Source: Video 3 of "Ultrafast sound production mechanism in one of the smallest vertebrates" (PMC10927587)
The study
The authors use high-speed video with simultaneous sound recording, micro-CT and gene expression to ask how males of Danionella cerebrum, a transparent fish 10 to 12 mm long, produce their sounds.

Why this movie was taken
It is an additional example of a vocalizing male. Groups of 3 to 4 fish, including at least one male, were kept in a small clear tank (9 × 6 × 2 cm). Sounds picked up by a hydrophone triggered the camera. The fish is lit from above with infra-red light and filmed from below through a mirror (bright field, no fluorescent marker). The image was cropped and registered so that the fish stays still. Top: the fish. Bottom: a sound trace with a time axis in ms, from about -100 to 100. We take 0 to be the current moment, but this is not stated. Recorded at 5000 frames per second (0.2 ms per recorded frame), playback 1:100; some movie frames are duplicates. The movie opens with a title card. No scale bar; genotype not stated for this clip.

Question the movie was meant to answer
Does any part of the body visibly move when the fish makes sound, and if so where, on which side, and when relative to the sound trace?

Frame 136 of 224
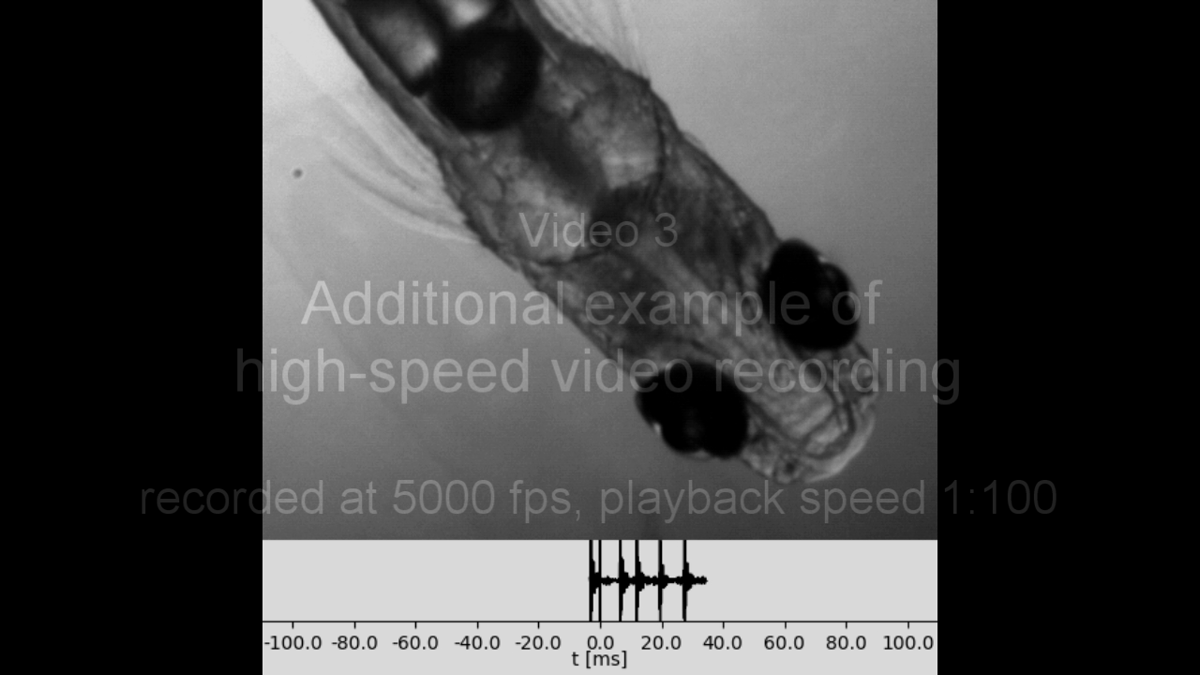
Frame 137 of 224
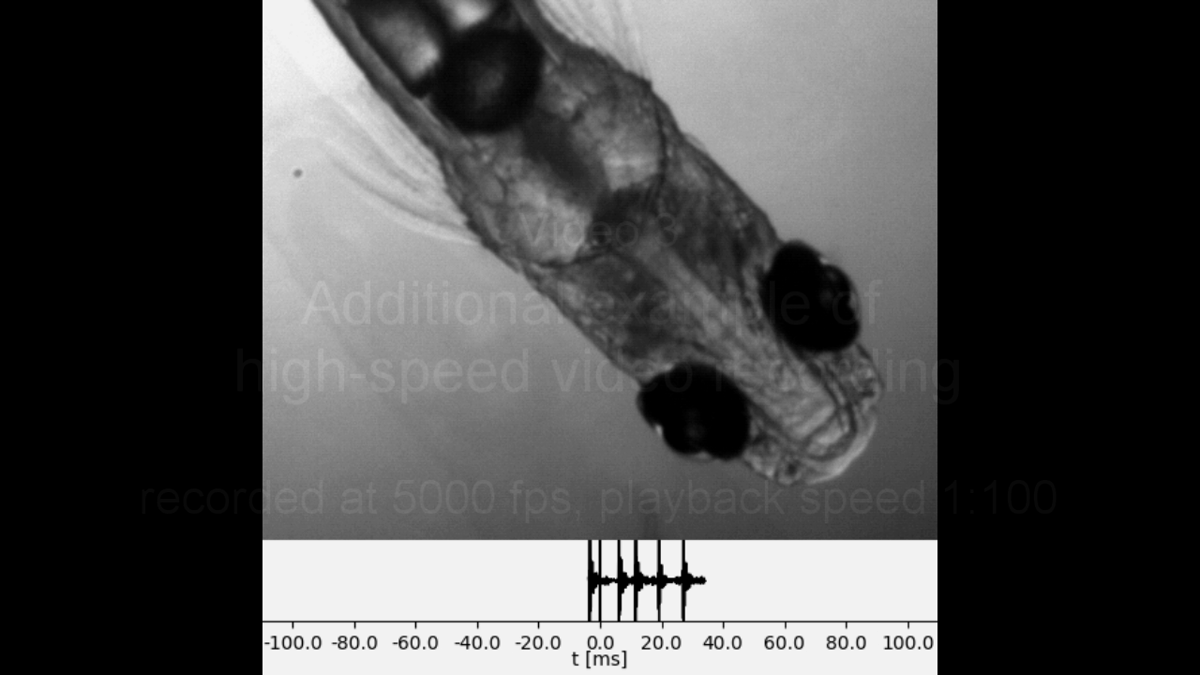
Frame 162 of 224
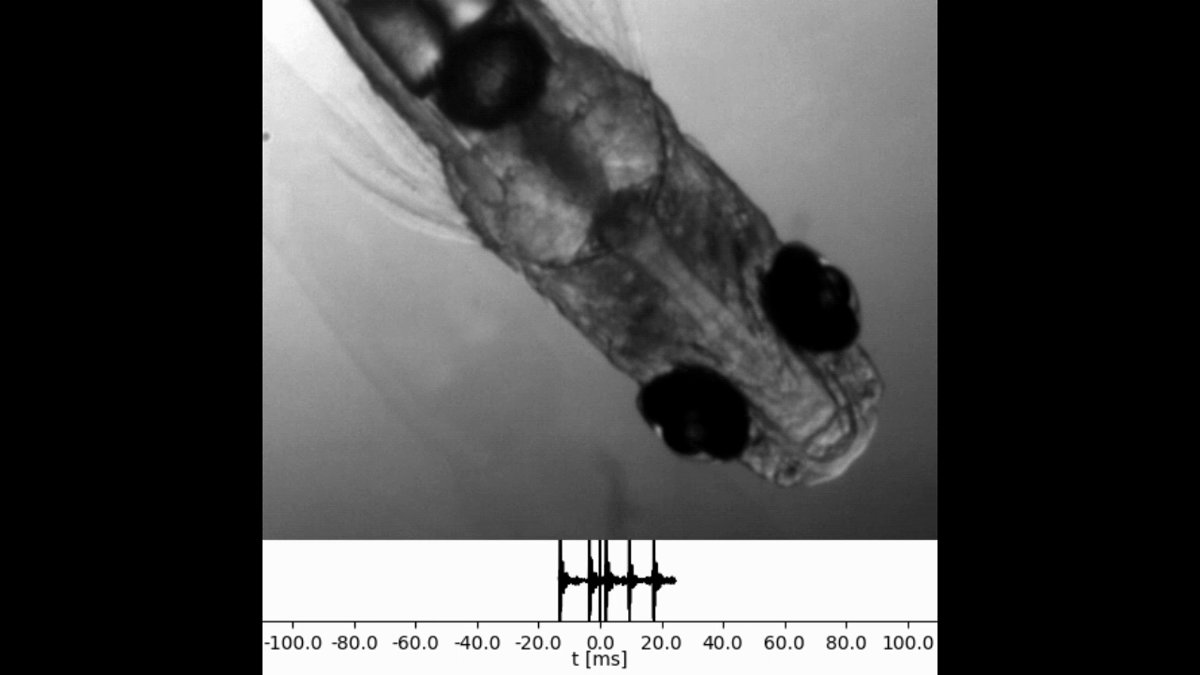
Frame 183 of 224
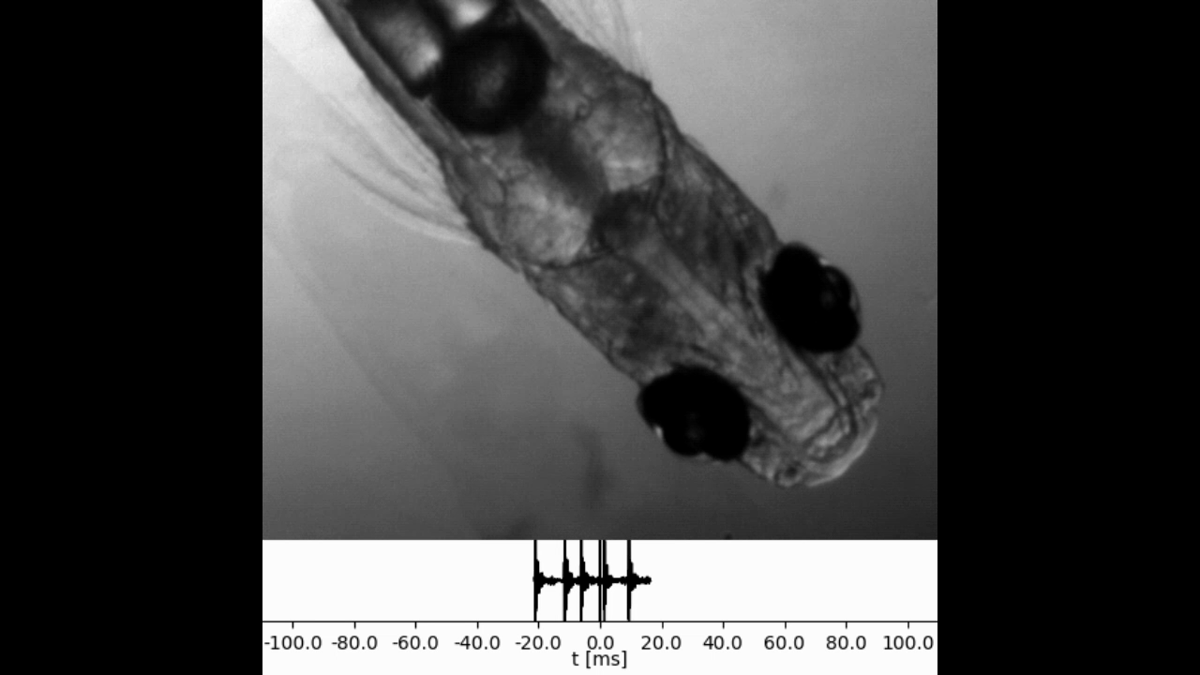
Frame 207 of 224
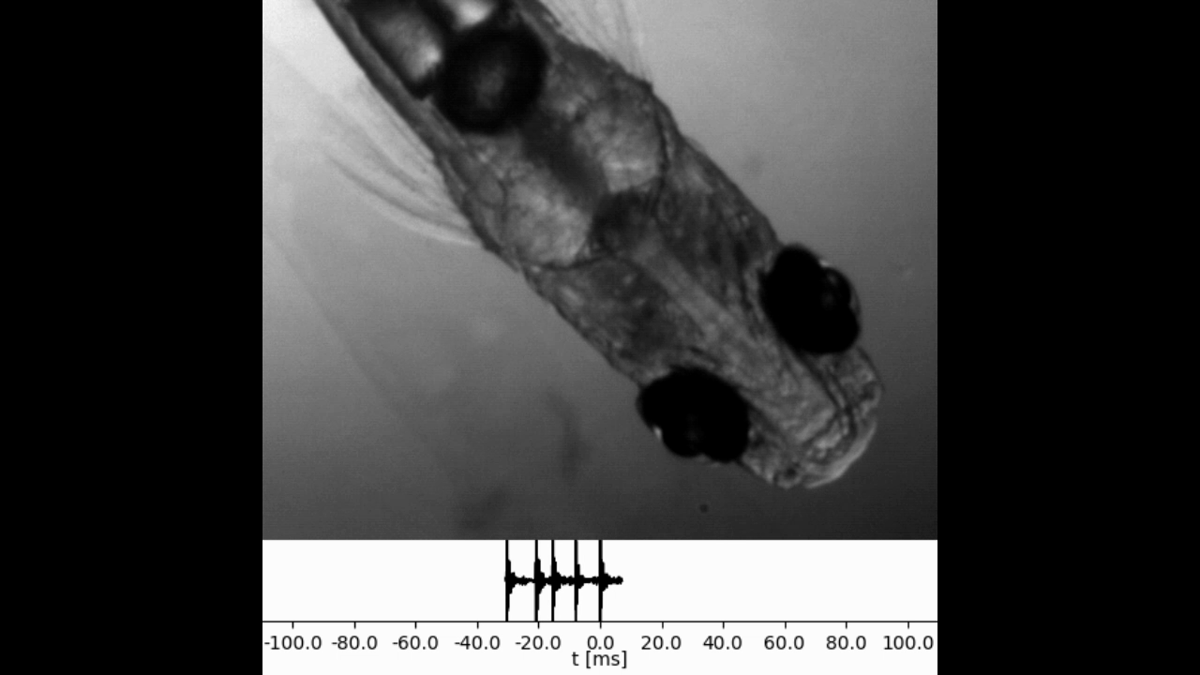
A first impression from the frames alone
The two flanks strike the bladder strictly in turn, one per sound pulse. Pulses two and four coincide with an inward jump of the margin on the particle-side flank, and pulses three and five with a jump on the opposite flank. That opposite flank is already dented after pulse one. No pulse shows both flanks moving. The call rate is therefore about twice the rate of either flank. This answers the question the movie was made for. Alternating single-sided compression would be unusual next to the bilateral sonic muscle contraction described in many other swim-bladder sound producers. Pulse one is inferred only, because the title hides its onset.

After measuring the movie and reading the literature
Tiny fish drums its bladder sides in turn
At each of the four sound pulses that can be checked in this clip, one side of a male Danionella cerebrum's front swim bladder snaps inward, and the sides take turns, which the source paper already reports and plots for another clip.

A male Danionella cerebrum makes a short train of sharp sounds, and the question is which part of the body moves with each one. The first reader saw the two sides of the front swim bladder chamber jump inward in turn, one side per pulse. For the four pulses that can be checked, that is right.

What could not be tested comes first. Pulse one starts under the title, and no muscle can be recorded or silenced in a published clip, so cause is not tested here.

After re-registering the frames on the head, I followed each margin. Pulses two to five reach the zero cursor at about frames 153, 167, 187 and 207. The lower-left margin moves in by 6.4 and 5.4 pixels at pulses two and four, and the upper-right by 13.3 and 11.0 pixels at pulses three and five. The other margin moves less than one pixel at pulses two, four and five. At pulse three the lower-left margin moves 5.4 pixels outward: it springs back about one movie frame before the other side strikes. So both sides do move there, but only one inward. A dent already present on the upper-right when the title clears fits a hidden strike at pulse one, which remains inference.

The burst runs at about 132 pulses per second and each side at 65 to 78, so "about twice the rate of either flank" holds, though the spacing is uneven.

Other movies agree. Movie S2 alternates in 5 of 5 measured pulses and Movie S5 in 16 of 16. Movie S6 is the exception: 9 of 9 on one side, at half the rate. Alternation is one calling mode, not a rule for every call. For S5 and S6 I read the authors' own line scan.

None of this is new. The paper states that 120 Hz bursts alternate left and right at 60 Hz per side, plots it in Fig. 2D beside the one-sided mode in 2E, and names both in movie legends. It also makes the comparison with other fishes, naming the northern sea robin as the only other alternating case. A piranha study confirms the contrast, with both sides firing together, and also lists the sea robin as alternating. The rib, cartilage and muscle behind the jumps rest on the paper's side views, anatomy and model.

The one leftover, a longer first gap here and in S2, is already visible in the paper's Fig. 1B. The finding is real, correctly interpreted, and the paper's own result.

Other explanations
1. Registration or rocking artefact (about 1%): a sideways jerk would shift both margins the same way at once. At pulses 2, 4 and 5 the quiet margin moves under 1 px while the other moves 5-11 px, and the trunk control does not step. At pulse 3 both margins shift in the same image direction, so that pulse alone would not exclude a jerk; but the two changes fall on different frames.
2. Both sides strike together with one hidden (about 1%): each margin gives a clear step at its own pulses.
3. Spring-back makes some main pulses (about 1%): spring-backs at 140-141, 180-181, 200-201 and 220-221 have no main pulse. The one at 165-166 precedes pulse 3 but coincides with the other side's own strike. The paper links spring-back to the quiet after-pulse.
4. Chance order: four pulses alone would alternate by chance 1 time in 8, but S2 (5 of 5) and S5 (16 of 16) repeat it.
5. Alternation is obligatory: rejected by S6 (9 of 9 on one side).

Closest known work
PMC10927587 (opened, source paper): same species, method, alternation and rate doubling; its alternation plot is Movie S5, and S3 is offered as an additional example. Nothing new is left apart from the side order of this one clip.
PMC8126449 (opened): piranha sonic muscles on both sides fire together, each sound pulse from both sides, so this is a contrast. Its introduction also says the sea robin Prionotus carolinus uses an alternating pattern, citing Bass and Baker 1991 and Connaughton 2004, and midshipman a synchronous one. Those originals were not found in the open search and not opened. Per the source paper the sea robin differs in having muscles that vibrate the bladder directly.

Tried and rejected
Whole-frame difference did not isolate the pulses. The first S5 pulse picker failed and its four values were not used; a second script stopped with an error before the S5, S6 and S2 parts; the repaired one gave 16 pulses for S5 and 9 for S6. A rear region in S2 was dominated by drift and dropped. The S5 and S6 counts read the authors' own line-scan overlay on one movie frame each, not an independent track; only a variance map of the S5 fish was made.

